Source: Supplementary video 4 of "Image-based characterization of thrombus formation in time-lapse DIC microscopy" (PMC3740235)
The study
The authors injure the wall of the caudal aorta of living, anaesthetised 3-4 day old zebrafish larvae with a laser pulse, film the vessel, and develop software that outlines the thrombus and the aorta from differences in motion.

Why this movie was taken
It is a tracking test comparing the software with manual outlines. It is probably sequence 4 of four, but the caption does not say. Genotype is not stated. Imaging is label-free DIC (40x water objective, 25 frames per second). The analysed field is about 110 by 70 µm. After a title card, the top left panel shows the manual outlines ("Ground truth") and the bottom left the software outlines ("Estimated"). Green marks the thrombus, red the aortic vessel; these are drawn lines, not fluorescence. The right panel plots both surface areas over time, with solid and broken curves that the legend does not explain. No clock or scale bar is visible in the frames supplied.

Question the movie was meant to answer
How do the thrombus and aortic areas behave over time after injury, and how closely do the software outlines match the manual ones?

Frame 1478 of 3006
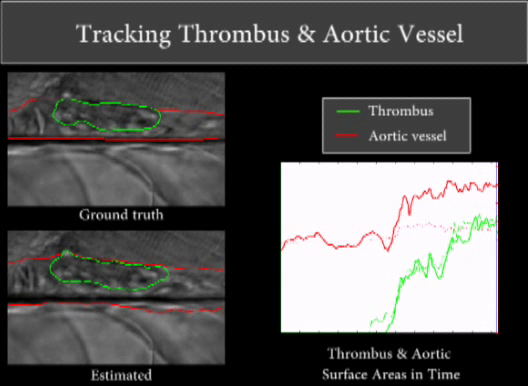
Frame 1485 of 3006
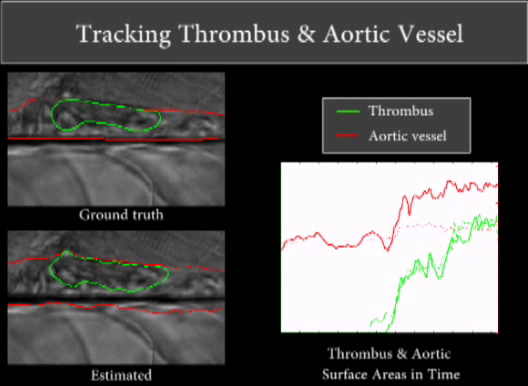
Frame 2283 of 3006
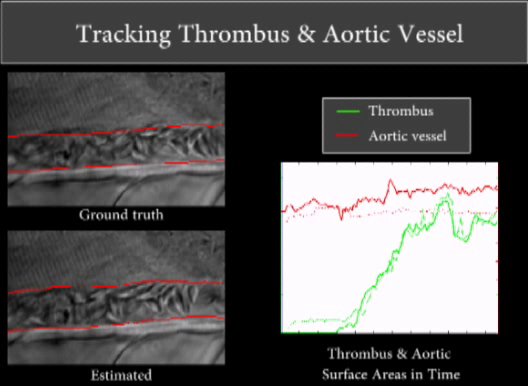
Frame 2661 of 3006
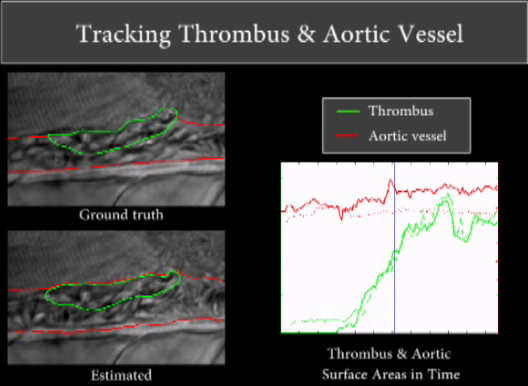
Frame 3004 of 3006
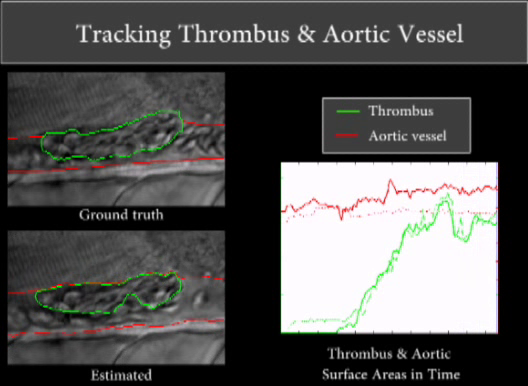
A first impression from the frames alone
The clot loses and regrows its free tip while its wound end stays anchored. The clot reaches almost across the field near frame 2832, is much shorter by 2918 and settles at an intermediate length by 3004. The wound end and the thickness of the anchored part barely change. Plotted area falls by roughly 30% and partly recovers in both manual and software curves, so this is unlikely to be a tracing quirk of one method. Loss confined to the tip suggests graded stability along the clot, with a firm root and a weakly bound tail that is shed and recaptured. Low fibrin or weak thrombocyte activation in the tail is a guess, and no detached fragment was seen.

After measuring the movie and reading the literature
Clot loses its tail and new cells replace it
In one of three readable recordings of injured zebrafish larvae, the end of the blood clot farthest from the wound crept away, disappeared within half a second and was partly rebuilt by other cells, while the wound end barely moved.

The first reader's observation holds, for one event in one sequence. In Sequence 4 the clot reaches the left edge of the field at about 45 s. By 48-50 s its tip has retreated about 20 µm, and it then partly advances again. Manual and software outlines agree, plotted area falls by about a third, and the wound end moves no more than 2-3 µm.

The strongest evidence avoids the outlines. The movie also holds the unmarked footage. There, tail texture correlation drops to -0.25 in one half-second step at 47.6 s, while the clot just inside the break, the middle and the wound end stay at 0.84-0.92. Background is registered to 0.3 px. A tracing quirk, a splice or a general focus change cannot explain that.

Three things the explanation needs are missing. No fragment was seen leaving, and at this sampling none could have been. Flow was not resolved at the moment of loss. Fibrin and thrombocytes were not imaged. So 'shed' is an inference, and its cause is untested.

What can be added is motion. Before the loss, clot texture creeps toward the tip, slowest at the wound (0.20 µm/s) and fastest at the tip (1.37 µm/s). Notochord is still, and the pre-clot vessel and shuffled frames give no consistent direction. Flow before the clot probably ran from wound to tip: one of two opposed short-lag tests passes, the other only ties, and two longer lags fail. The rotated clot in Fig. 1 fits tailward aortic flow, if its orientation is literal.

One result counts against simple stretching. After the break, speed jumps from 0.17 µm/s in the clot to about 2 µm/s in the new tail. That favours a firm clot trailed by loosely held, or merely queued, cells. 'Recaptured' is also unsupported: the cells that return look different, and they are largely lost again, gradually.

Abrupt loss with regrowth occurs in 1 of 3 scorable sequences. Slow drift toward the tip occurs in 3 of 3, with faster motion at the tip in 1 of 3.

The paper plots this dip in Fig. 16c, and apparently again in Fig. 1c, without discussing it in the passages read. Embolising clumps are known in fibrinogen-null zebrafish larvae, and detachment of loose platelets from a firm core in mice. This is a small, measured case of a known kind.

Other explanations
1. The tail was never bound clot but slowed cells queued beyond a partial blockage: about 20%. For: after the break, tail speed jumps about tenfold relative to the neighbouring clot; tail texture memory over 3 s is only about 0-0.33. Against: before the break speed rises gradually, and individual cells stay recognisable for about 7 s.
2. Tail swings out of the focal plane and back: about 7%. For: a single DIC plane. Against: different cells fill the space and the old ones do not return.
3. Outline or software quirk: about 1%. Unmarked footage shows the change.
4. Drift, splice or whole-field focus change: about 1%. Background is within 0.3 px and the other boxes keep 0.84-0.92 at the step.
5. Tail pulled back into the clot: about 1%. In the 47.2-49 s window all 8 accepted tail matches move outward (small n).
Contributor, not excluded: a fixed dark feature at about 29 µm, present from the start, lies at the break.

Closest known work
Nearest opened paper: PMC7826895 (passages). After laser injury, fga-/- zebrafish larvae show clumps of fluorescent thrombocytes embolising after initial adhesion. Same: larval zebrafish, laser injury, loss of clot material. Differs: labelled thrombocytes in mutants, and a venous occlusion assay as the other readout; the passages read do not describe tip-only loss with rebuilding.
PMC9604507 (review, passages): mouse microvascular thrombi have a packed core and a shell of loosely, transiently adhered platelets that frequently detach. Same: firm part and labile part. Differs: mouse platelets, core/shell rather than root/tail.
PMC7224566 (abstract opening only): model of thrombus deformation and possible release of emboli.
PMC6899896 (abstract opening only): Bambi-/- mice with increased embolisation.
What is left as new: the measured outward creep and tip-only loss with rebuilding in one label-free larval aorta clot. Eight searches of titles and abstracts found no report of it.

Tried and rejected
Recomputing area from the broken green outlines failed, so plotted curves and tip positions were used. Flow cannot be read from 0.5 s steps. The Seq 3 flow test found no matching panel pairs, so flow there is unknown.
Against my reading: Seq 2 and 3 show slow drift toward the tip (about 0.2-0.6 µm/s) without a clear gradient, and some edge bins go the other way (Seq 3 -0.34 and -0.21; Seq 2 -0.56; Seq 4 upstream +0.34 µm/s). The whole-period gradient (0.016 per s, 95% 0.010-0.023) averages a graded phase before the break and a stepped phase after it, so I no longer read it as uniform stretching. Tip speed depends on the match threshold (1.46, 1.22, 0.91 µm/s), though the order does not. After the break the tail yields only 3-6 accepted matches per frame, against about 1 by chance. The statement that inner cells stay unchanged is narrowed to the step of the loss only. Seq 2 speeds use an approximate time step.

